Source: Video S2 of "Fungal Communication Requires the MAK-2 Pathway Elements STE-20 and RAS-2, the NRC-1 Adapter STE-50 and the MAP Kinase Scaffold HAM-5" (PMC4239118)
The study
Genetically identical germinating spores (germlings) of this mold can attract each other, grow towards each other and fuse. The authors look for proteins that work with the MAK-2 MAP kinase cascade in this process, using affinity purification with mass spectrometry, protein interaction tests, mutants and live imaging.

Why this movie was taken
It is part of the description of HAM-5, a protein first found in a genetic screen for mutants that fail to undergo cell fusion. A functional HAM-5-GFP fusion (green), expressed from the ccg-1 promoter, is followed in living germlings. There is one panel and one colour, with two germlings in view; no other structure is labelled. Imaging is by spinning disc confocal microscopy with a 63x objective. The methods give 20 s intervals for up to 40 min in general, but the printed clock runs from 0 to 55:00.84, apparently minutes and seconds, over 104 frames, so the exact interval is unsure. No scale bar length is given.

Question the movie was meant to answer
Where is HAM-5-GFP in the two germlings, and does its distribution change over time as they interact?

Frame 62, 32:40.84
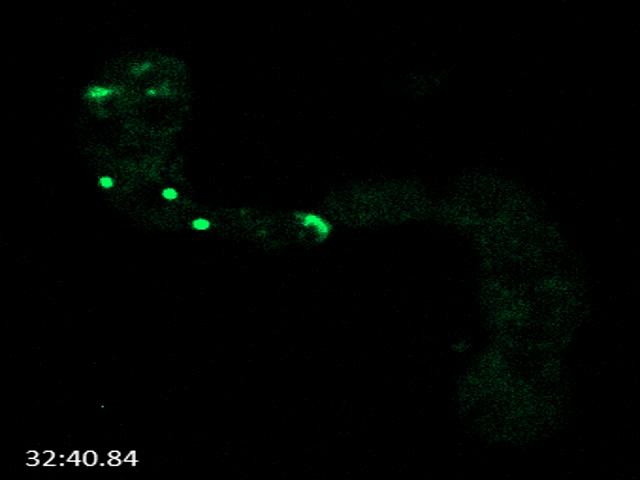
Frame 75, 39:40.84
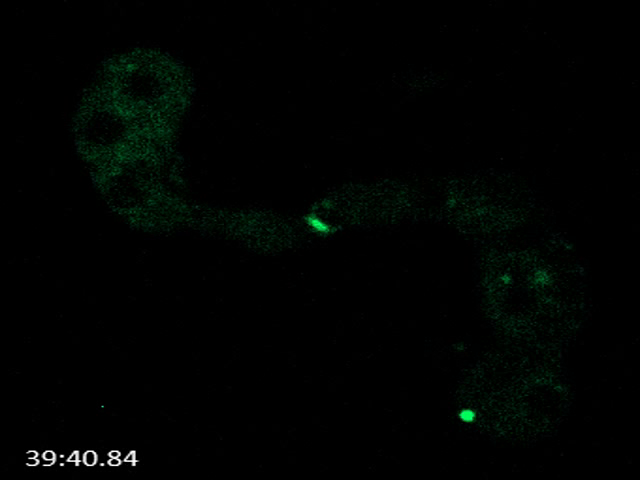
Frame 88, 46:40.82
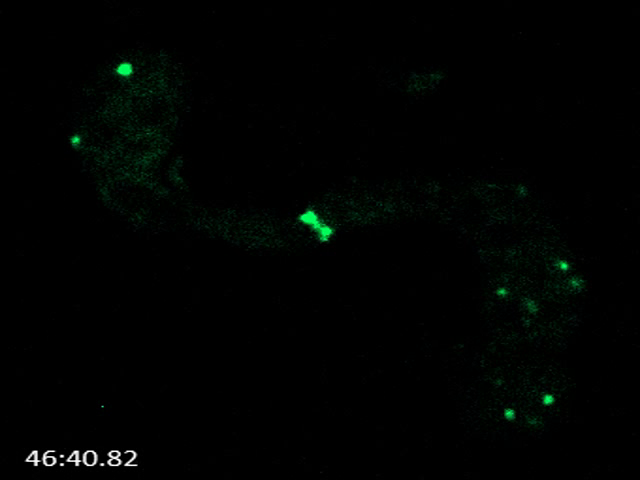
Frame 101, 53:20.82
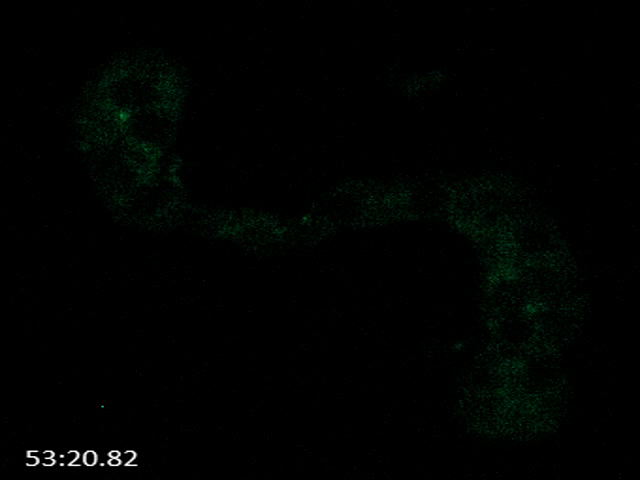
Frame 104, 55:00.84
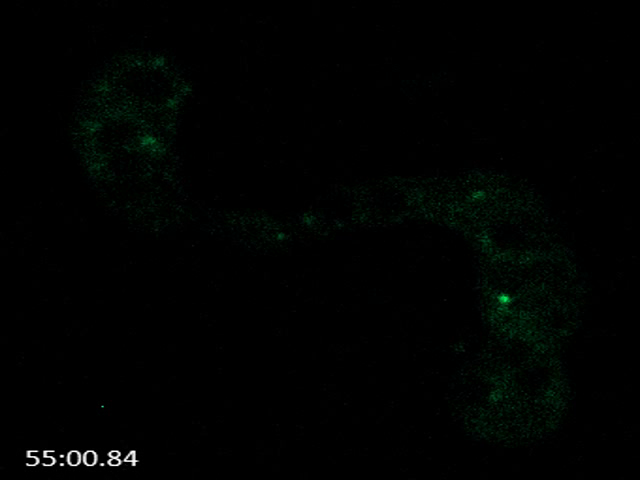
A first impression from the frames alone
The HAM-5 contact band turns into two lobes and is lost from its middle first, like a ring around an opening. Seen: a compact continuous bar at 44:00 has two brighter ends and a thin middle by 45:20 to 47:00. At 48:40 two unequal end spots remain with a weak middle, and by 50:20 only traces are left. Known: fusion needs local wall removal and a membrane pore at the contact. Inference: HAM-5 may be displaced outward into a ring, seen edge-on, around the site of wall remodelling or the pore. Loss of the middle would then precede loss of alternation by a few minutes and mark when opening starts. Caveat: a faint out-of-focus object away from the cells becomes more visible from about 45:20, so the focal plane may have shifted just as the lobes appeared, and uneven dissolution could look the same.

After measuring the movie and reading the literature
Fusion signalling protein leaves contact centre before edges
In this one pair of touching fungal cells, a plate of the signalling protein HAM-5 hollows out from its middle over about five minutes, leaving two spots at the edges of the contact that then vanish; a rim around an opening between the cells would look like this, but the opening itself was not tested.

When two Neurospora germlings meet, the MAK-2 scaffold HAM-5 gathers as a bright bar at the contact. The first reader saw the bar become two lobes and lose its middle first. In this one pair the pixels confirm it: the inner minimum relative to the end peaks falls from about 0.95 at frames 77-80 to 0.75 at 86, 0.34 at 92 and 0.22 at 94, while the peaks move apart. The last spots lie just inside the edges of the neck.

What was not tested comes first. There is one optical plane and no membrane or cytoplasm marker, so neither a ring nor a pore is shown, and no nucleus is clearly seen to cross. The focus warning was justified: debris visible in the paper's DIC panel brightens fourfold exactly between frames 85 and 86, and the bar lengthens with it. The shallow dip before that step (0.80) is no deeper than stray earlier values. The later fall from 0.75 to 0.22, while focus drifts only slowly, is harder to explain by focus. Dimming does not explain it either: the earlier bar at a similar total stayed at 0.79-0.92. The most hollow frames are unsaturated.

Of five other movies, two show something similar, one contact each. HAM-5 in fusing hyphae (Video S5) goes from full band to two spots to nothing in about a minute, in very few frames; membrane RAS-2 (Video S7) loses its middle, noisily. So 2 of 2 HAM-5-GFP contacts seen to lose their band split first; Video S4 was not opened. Videos S1 and S3 keep their bands, judged by eye.

The best reading, about 60%, is that the centre is cleared while the contact opens. The two cells' alternation also weakens (correlation -0.74 before, +0.27 in frames 84-94), but in a short window chosen afterwards, and it starts together with the hollowing, so the proposed time order is not supported. Irregular dissolution into two remnants is the main rival.

The source paper, in the passages read, reports contact accumulation only, and its figure stops at 38:20. A sister paper says HAM-5-GFP stays until cytoplasms mix. An expanding ring at the fusion contact is already described for CSR-3 in this fungus. What is left as new is HAM-5 hollowing before it is lost, in two contacts. Z-stacks with a membrane dye and a cytoplasmic marker in one partner would decide it.

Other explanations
1. Uneven dissolution into two remnant clusters with no opening: 20%. For: lobes unequal; a small spot at the upper site persists to frame 104; a hollow disc was never seen. Against: both remnants lie near the neck edges; the earlier fading left no lobes.
2. Refocus alone, cutting a ring or curved plate at another depth: 13%. For: the step at frame 86 in object, band length and total; the dip before it is within earlier stray values. Against: the fall from 0.75 to 0.22 at a slowly drifting focus.
3. Two tip crescents, one in each cell, meeting at the edges (X-shaped band in 65-67 and 86): 5%. Against: in 88-94 the centre itself is dim.
4. Bleaching or saturation: 2%. Neither selects the middle; unclipped frames 93-94 are the most hollow.

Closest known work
Nearest: PMC12561907 (Herzog 2025, opened by passages). GFP-CSR-3 arrives after contact and appears as an expanding ring, read as lying around the forming fusion pore, in N. crassa germlings and hyphae. Same: organism, stage, likely geometry. Differs: CSR-3 is a chitin synthase regulator absent from tips before contact; HAM-5 is a signalling scaffold already there as a filled plate.
PMC4238974 (Jonkers 2014, opened by passages): HAM-5-GFP stays at the germling contact until the cytoplasms mix; after membrane merger oscillation is coordinated in both hyphae. Same protein; no ring or centre-first loss in the passages returned; its figures and movies were not viewed.
PMC13075794 (opened by passages): EOP-1 and SO gather at the contact; no ring passage returned.
PMC6455062 (review, opened by passages): no relevant ring passage returned.
BEM-1, SO and MAK-2 papers may describe similar rims (recalled, not tested; not found).
Left as new: HAM-5 going from filled plate to two edge spots before it is lost, in 2 contacts.

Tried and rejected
Rejected as sole causes: saturation and dimming. Refocus as sole cause is unlikely but not excluded. Searched for proof of fusion without success: a dark void beside the contact in frames 97-104 does not clearly cross; tip cytoplasm levels are 7-11 in both cells around the event; S5 diffuse levels stay unequal but in badly placed regions. The inner/outer ratio was demoted because it also tracks band length.

